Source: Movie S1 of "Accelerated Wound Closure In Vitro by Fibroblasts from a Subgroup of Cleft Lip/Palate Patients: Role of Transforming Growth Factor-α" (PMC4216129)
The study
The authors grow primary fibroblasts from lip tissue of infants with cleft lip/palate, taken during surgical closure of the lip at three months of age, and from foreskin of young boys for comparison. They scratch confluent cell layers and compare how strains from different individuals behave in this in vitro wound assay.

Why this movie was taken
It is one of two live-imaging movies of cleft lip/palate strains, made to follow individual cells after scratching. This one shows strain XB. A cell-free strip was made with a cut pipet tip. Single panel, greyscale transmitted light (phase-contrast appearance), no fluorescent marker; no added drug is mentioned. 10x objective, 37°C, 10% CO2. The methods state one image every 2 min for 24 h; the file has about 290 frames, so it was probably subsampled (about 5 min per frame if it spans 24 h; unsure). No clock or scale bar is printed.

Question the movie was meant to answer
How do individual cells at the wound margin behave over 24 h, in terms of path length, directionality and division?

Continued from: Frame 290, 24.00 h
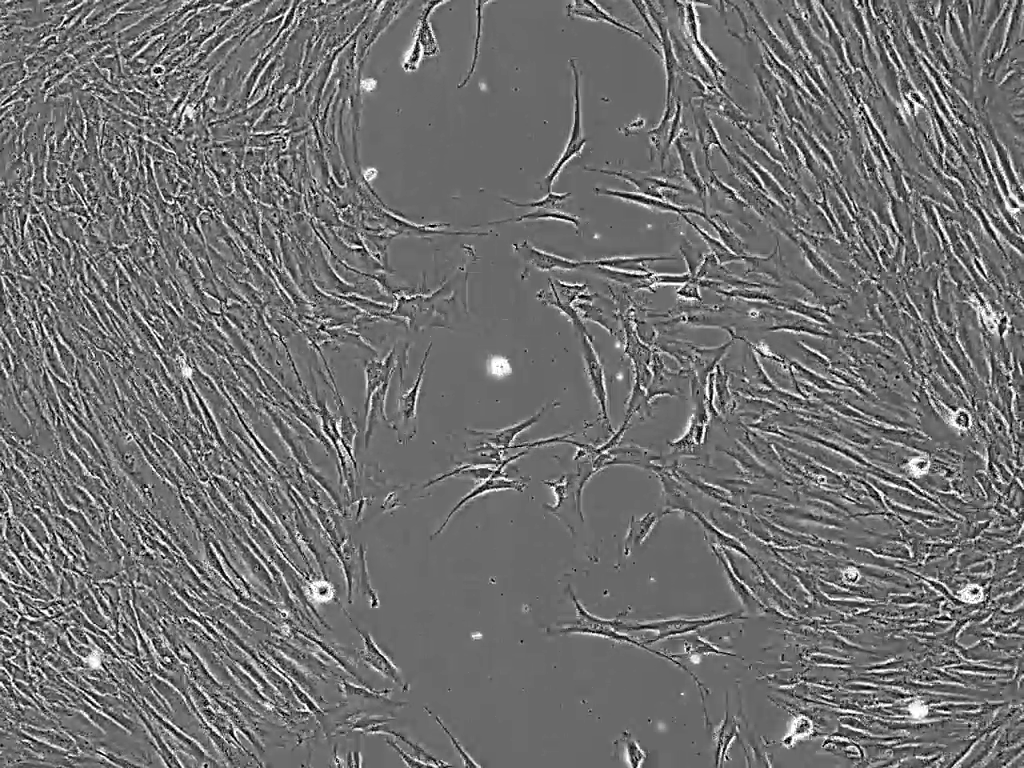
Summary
Scratching gave confluent lip fibroblasts a free edge, and they partly refilled the strip through individual crawling plus division. Until about 5 h, most margin cells only probed, and one escaped early from the denser sheet. By 7–10 h, more fibroblasts had polarised outward, probably with Rac-driven fronts and actomyosin pulling the rear, while the packed edges behind moved little. Several pioneers paused at 11–13 h, and closure nearly stopped, with about three quarters of the strip still bare. Most of them divided; the escaped cell only contracted as its tail broke, then respread.

From 14 h, leaders came close across the strip but often turned along it, sometimes after touching neighbours, as contact inhibition of locomotion would predict. A fragile bridge formed by 20.68 h, broke as a cell rounded at 21.34 h, and was rebuilt by 22.59 h, probably with its daughters. Division continued in both sheets to 24 h. The strip was then crossed by loose chains of spindles, but a little over 40% of it was still bare, so local links had formed without closure.

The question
The movie answers this partly. Margin cells moved outward overall, but free cells were not persistent. The escaped cell made its outward gain by about 12.4 h, then repeatedly reversed along the strip (15.70–22.59 h). From 7.4 to 20 h its net displacement was only about a quarter of its path, estimated from its position every half hour. That is one cell, and without a scale bar no absolute path length or speed follows.

Division is answered most clearly. It began before migration was well under way, was already visible at the margin by 1.83 h and continued to 24 h; many margin cells rounded, split and flattened within an hour (4.40–4.90, 19.35–19.76 h). Whether wounding stimulated it, or clefting matters, cannot be judged from one strain without an unwounded or foreskin control.

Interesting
1. Cells re-extended along lines left by retained tails or retraction fibres, both after division (12.71, 22.26 h) and in interphase (4.82 h), although one mother's daughters diverged (13.20 h). In other cells, retraction fibres guide daughters back into the mother's footprint (PMC7614879), so adhesion memory may preserve direction here. Moderately sure. Test: image paxillin and active β1 integrin, and laser-cut the fibres.

2. Isolated pioneers often stayed refractile longer than crowded cells, mainly after dividing. The companion split about 35 min after rounding, but its daughters flattened only at 14.03–14.20 h; the looser sheet's leader (17.69–19.10 h), the upper follower (22.67–23.83 h) and the escaped cell (from 23.00 h) were also slow. Sparse contact may delay readhesion, or these cells may be stressed. Low confidence, few cells. Test: H2B and FUCCI reporters across densities, with a death marker.

3. The sheets differed in style more than in yield: the looser one sent out broader fans, while much of the denser edge stayed aligned along or oblique to the cut, yet both had covered nearly equal areas at 7.14 h and again at 24 h. Packing and alignment may shape how cells escape without setting how much the sheet advances. Moderately sure of the difference, unsure of its cause. Test: scratch layers of controlled density on grooves parallel or perpendicular to the wound.

